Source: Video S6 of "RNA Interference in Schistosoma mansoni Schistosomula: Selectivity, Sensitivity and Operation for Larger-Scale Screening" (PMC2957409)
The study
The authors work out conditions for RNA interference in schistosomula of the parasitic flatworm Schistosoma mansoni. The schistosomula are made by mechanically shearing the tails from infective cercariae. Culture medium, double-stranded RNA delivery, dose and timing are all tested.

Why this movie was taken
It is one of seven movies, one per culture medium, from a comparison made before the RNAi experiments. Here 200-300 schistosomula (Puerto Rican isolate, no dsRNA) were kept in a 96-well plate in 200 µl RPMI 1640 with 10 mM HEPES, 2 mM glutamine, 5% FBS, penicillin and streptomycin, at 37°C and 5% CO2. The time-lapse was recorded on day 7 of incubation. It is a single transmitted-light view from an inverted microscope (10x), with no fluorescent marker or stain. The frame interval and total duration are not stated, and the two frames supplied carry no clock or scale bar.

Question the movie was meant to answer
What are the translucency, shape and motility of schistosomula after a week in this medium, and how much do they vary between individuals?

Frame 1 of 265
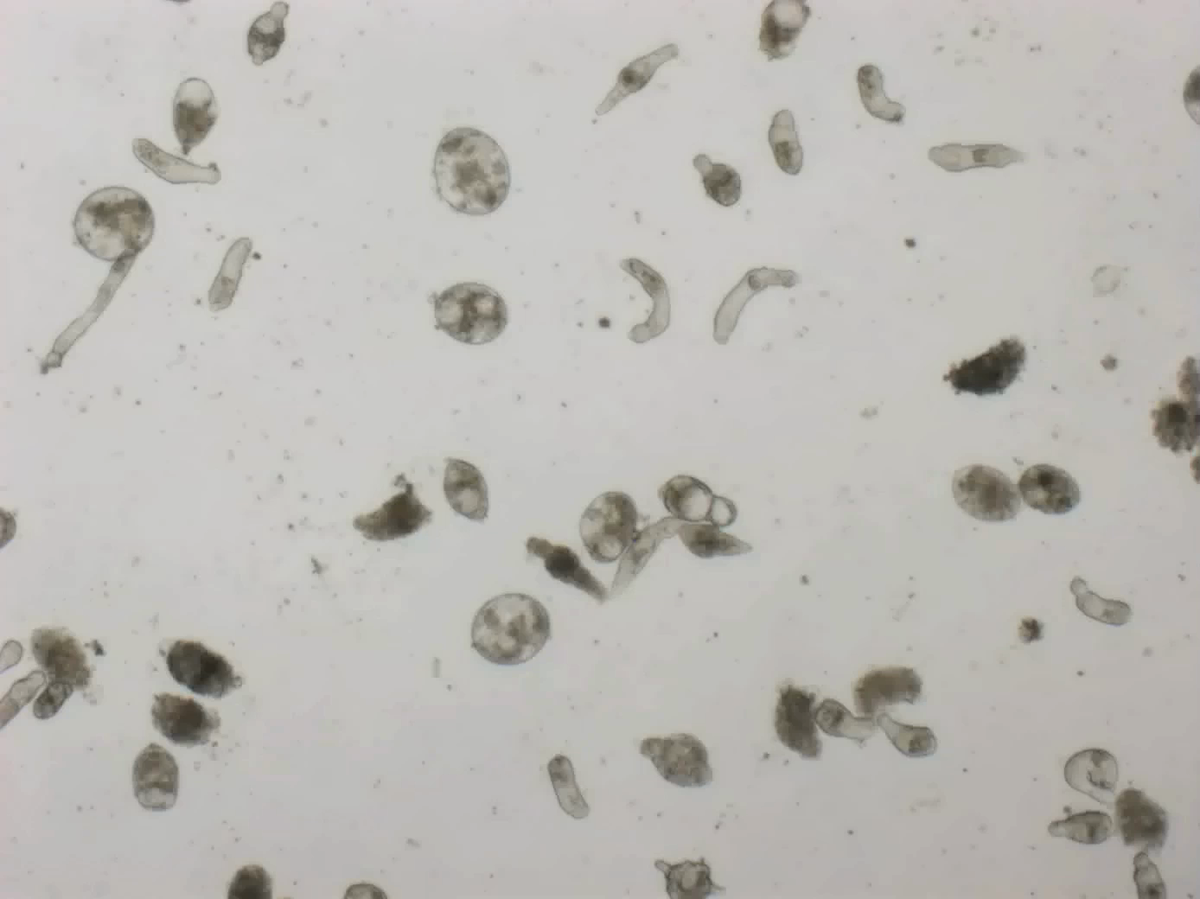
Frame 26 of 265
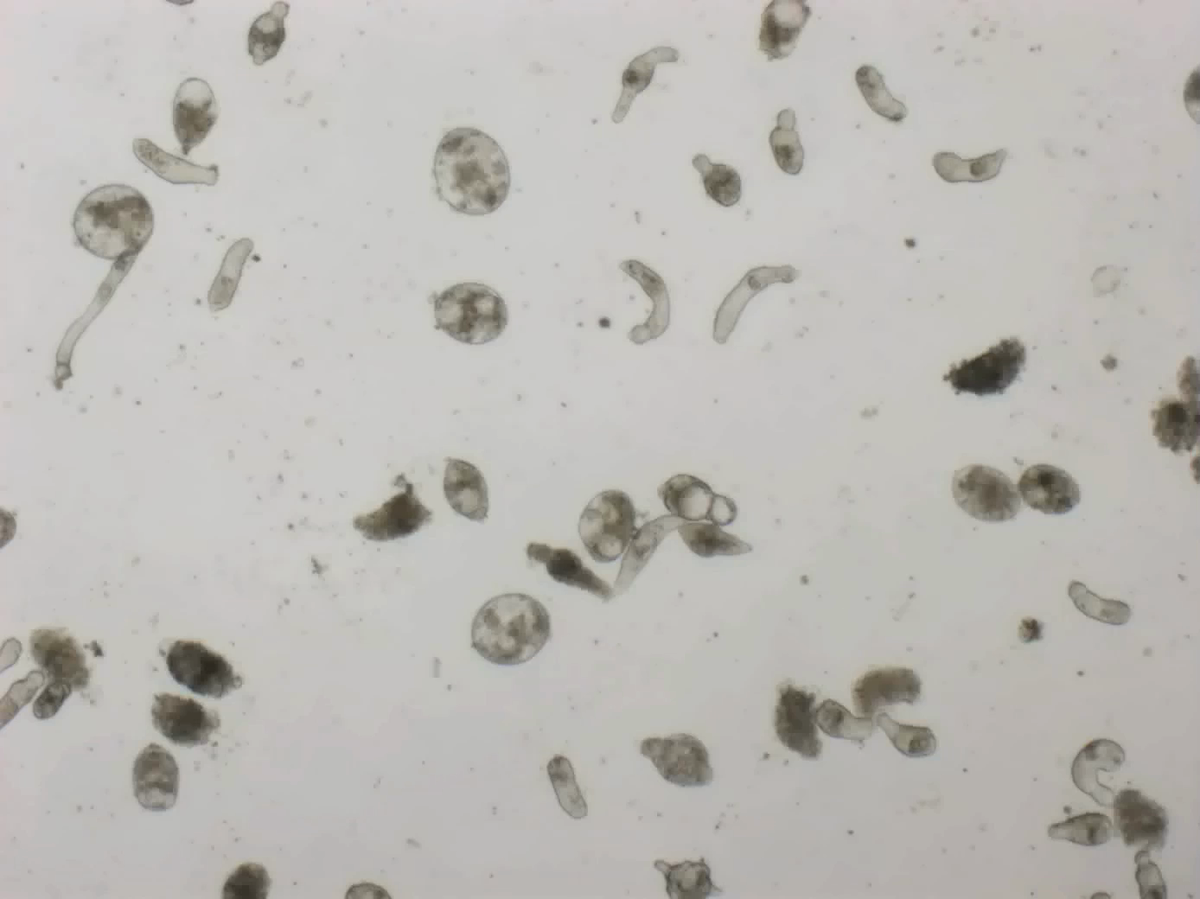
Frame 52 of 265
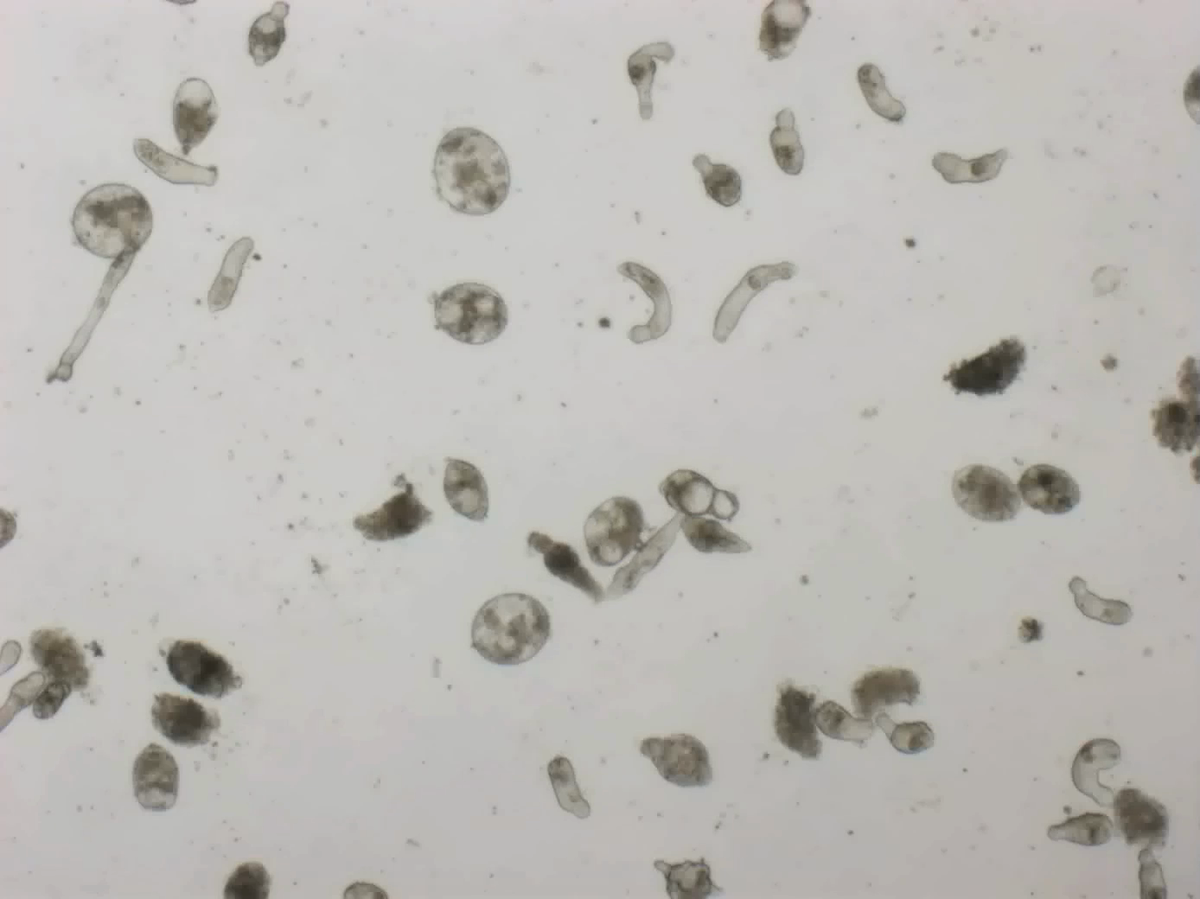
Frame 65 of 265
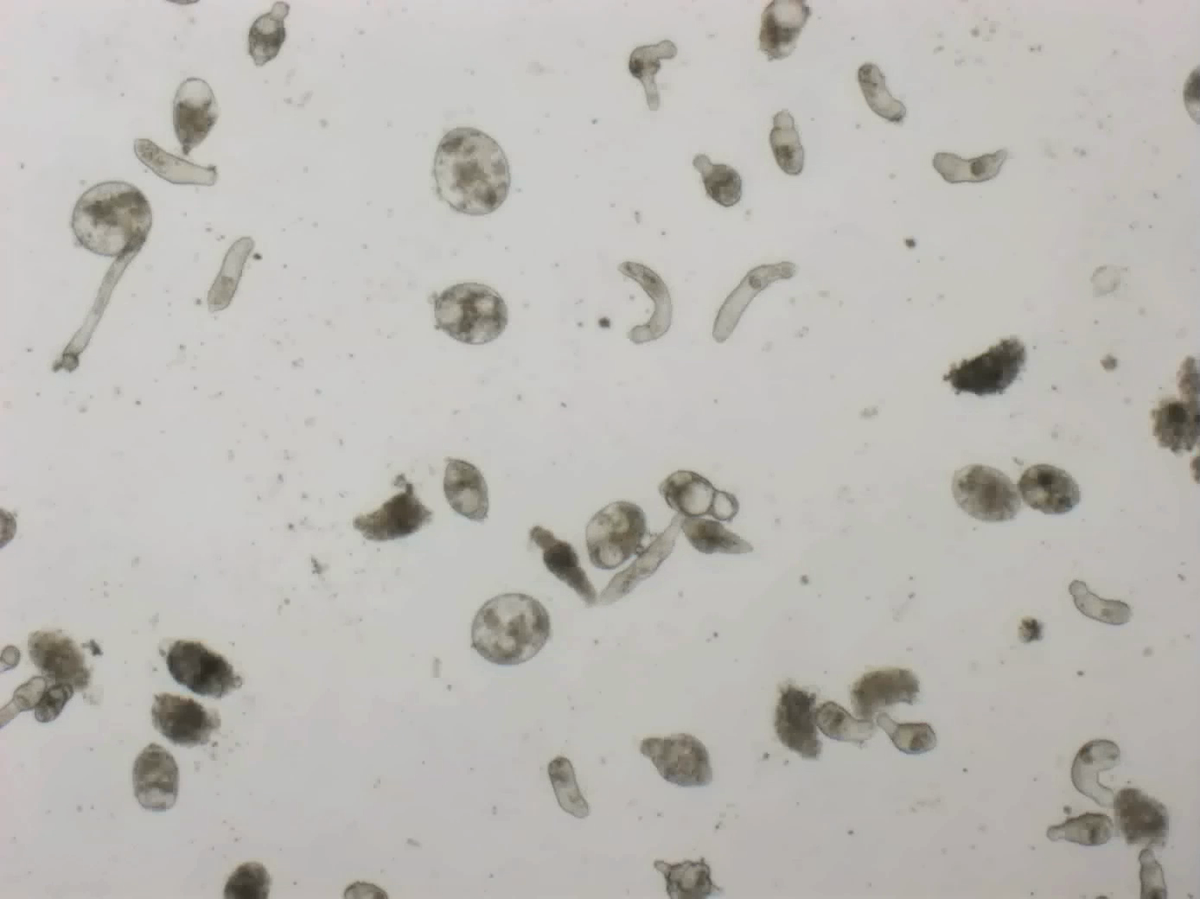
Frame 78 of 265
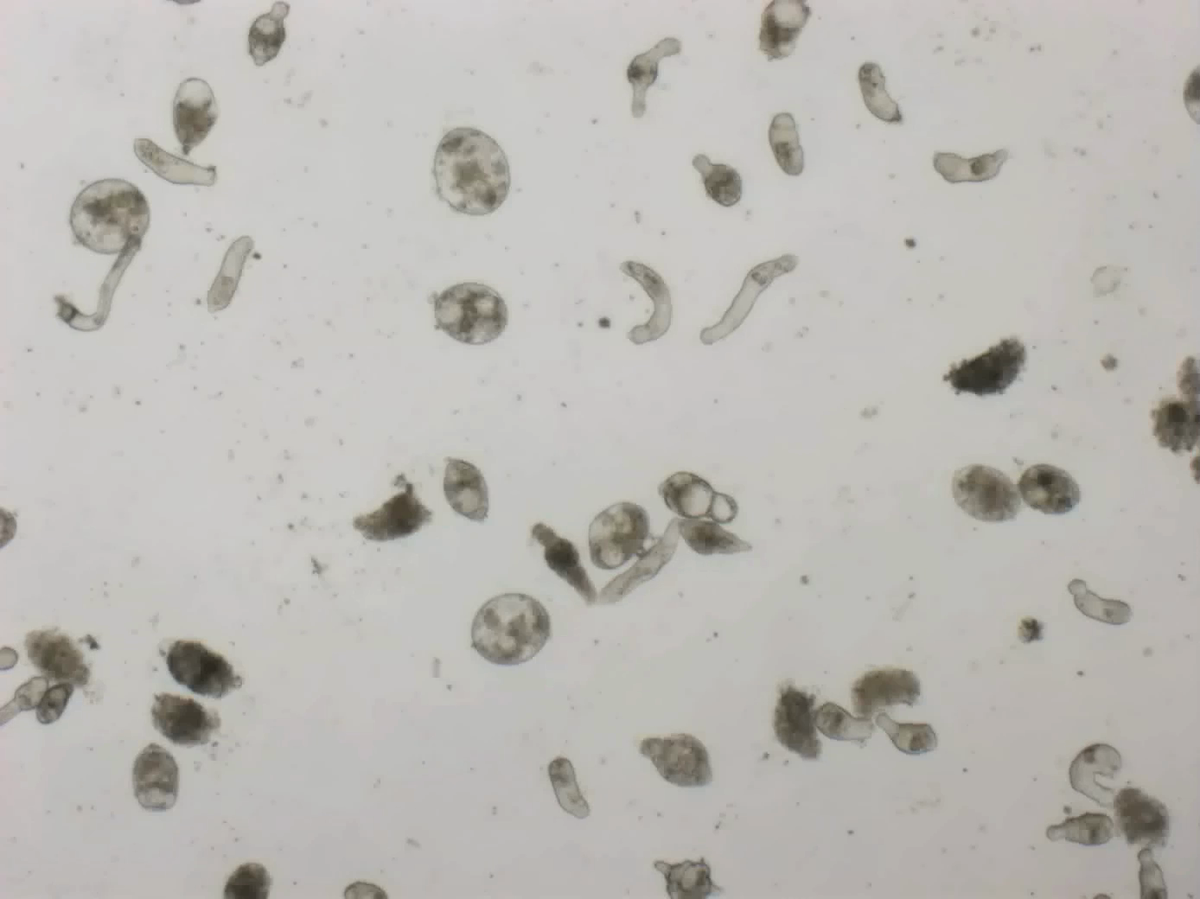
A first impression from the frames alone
A swollen sphere stays joined to a contractile process about twice as long as nearby free larvae. The process hooks (about 68-83), reaches out (91-155), kinks (near 215-234) and straightens again by the end. It never separates from the sphere, and the sphere shifts slightly while the process works, whereas isolated spheres stay put. The process looks roughly twice as long as most free larvae. It could be one animal with failed water control at one end and working muscle at the other, a larva stuck to a sphere, or a retained cercarial tail. If it is one animal, ballooning is compartmental and does not end neuromuscular function, so scoring whole larvae as alive or dead would misclassify it. The slow, graded, reversible bending argues against a week-old cercarial tail, but the unusual length keeps that option open.

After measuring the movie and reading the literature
Moving larva stuck to a swollen, passive one
The 'sphere with a working arm', seen once, is probably two young blood flukes, a living stretched-out larva touching a ballooned, unmoving one and pushing it around, rather than one animal with a swollen end and a working end.

Schistosomula kept for a week in RPMI do badly: many darken or balloon into vacuolated spheres, and a minority still bend and stretch. The first reader picked out one sphere joined to a moving process and asked whether one animal could be ballooned at one end and working at the other. The test that would decide, tracing the surface across the junction or separating the parts, cannot be run on this movie. Everything below concerns one specimen.

The movement is real. The process lengthens, hooks near frames 70-84, re-extends, stays kinked and partly straightens, ranging from about 110 to 159 px. The sphere is carried up to 9 px, whereas 3 of 3 isolated spheres move about half a pixel or less and drift is at most 0.15 px. Twice normal length is not confirmed: the process is typically 1.3-1.4 times the median free larva.

Two measurements favour two bodies. With one mask, the sphere part lies within the range of three isolated spheres and the process part, at 2,890 px2, within but near the top of the range of nine free larvae (1,930-2,918). And the collared near end slides 8-9 px after frame 81 while four of four sphere landmarks move only 1-2 px, as its overlap with the sphere's outline shrinks. In M199 a separate long larva likewise rests its tip on a vacuolated body. I put two bodies at about 80%. Adhesion, the touching end, death of the sphere and passive pushing are inferences.

Several observations go the other way. A strand inside the sphere runs to the junction, contact is never lost, the sphere at first turns with the process, and a retracting soft neck could also slide. Single larvae with one swollen and one narrow end occur: a DMEM larva with a huge vacuole has a stub that shifts slightly, and two of four pear-shaped larvae here score above the sphere floor. None has a full-length hooking process; the exact object recurs in 0 of 5 other movies. One animal remains about 15%, a retained tail about 4%.

The source paper reports rounding, degeneration and over 80% death in RPMI without describing joined larvae. That damaged larvae may still move is already a scoring class, 'degenerate but mobile', and touching worms are a recognised segmentation problem. What remains is a caution from one case: a swollen larva touching an active neighbour scored 4.5 for motion against 1.1 for isolated spheres, so contacts should be separated before motion is scored.

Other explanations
ONE ANIMAL, ballooned at one end (about 15%). For: strand to the junction, unbroken contact, early co-rotation. Single animals with one swollen and one narrow end do exist: in DMEM, a larva with one huge clear vacuole and a narrow stub that shifts only slightly (motion 3.5 for the whole and 4.1 for the stub, which may include illumination or field change). In the main movie, pear-shaped larvae score 1.1-2.5; two of the four (2.5 and 2.3) are above the sphere floor of 1.1, so small movement in them is not excluded. Against: area budget and slip; none of these has a full-length, hooking process.
RETAINED CERCARIAL TAIL (about 4%). For: length and a ragged two-pointed tip; Figure 1 M199 shows a fork-ended thread that may be a tail. Against: length changes of tens of percent, internal dark patches, an end knob that retracts, points only about 10-15 px long. That tails do not telescope in this way is prior knowledge, not tested here; muscle staining cannot be done.
IMAGING ARTEFACT (about 1%): drift and duplicate frames excluded.

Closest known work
Nearest: PMC2702839 (passages opened), which defines 'rounded' and 'degenerate but mobile' for schistosomula scored at day 7. Same: disrupted shape with motility is an established class. Differs: drug-induced, no sphere joined to a process. 
PMC7752906 (passages opened): segmentation of touching worms, <0.47% overlapping at 40 per well, clear and degenerate worms handled separately. Same: touching larvae are a known measurement problem. Differs: no passive sphere being moved. 
PMC6272620 (passages opened): drug-induced vacuoles that 'presaged the eventual death of the parasite'. Differs: no regional motility. 
Source PMC2957409: rounding and death in RPMI. 
Left as new: only the single instance of a swollen larva being displaced by a neighbour. PMC3409125, PMC6375649 and PMC8103320 were seen as search results only.

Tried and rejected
Contact angle from the mask alone: falls by about 15 degrees but the sphere rotates about 7-9 degrees the same way, so it did not separate the readings; replaced by landmark tracking. The collar template contains some sphere background. Rim-minimum angles after frame 200 jump between collar and process edge and were not used. A check returned no output and was replaced by a check. Earlier area split by subtraction was replaced by the same-mask count of a check. Schneider's lengths (n=3) are too few. The object boxed as 'vac16' (7.9) proved to be an ordinary motile larva. The statement that pear-shaped larvae hardly move was softened. Searches for larvae adhering to dead larvae found nothing specific.

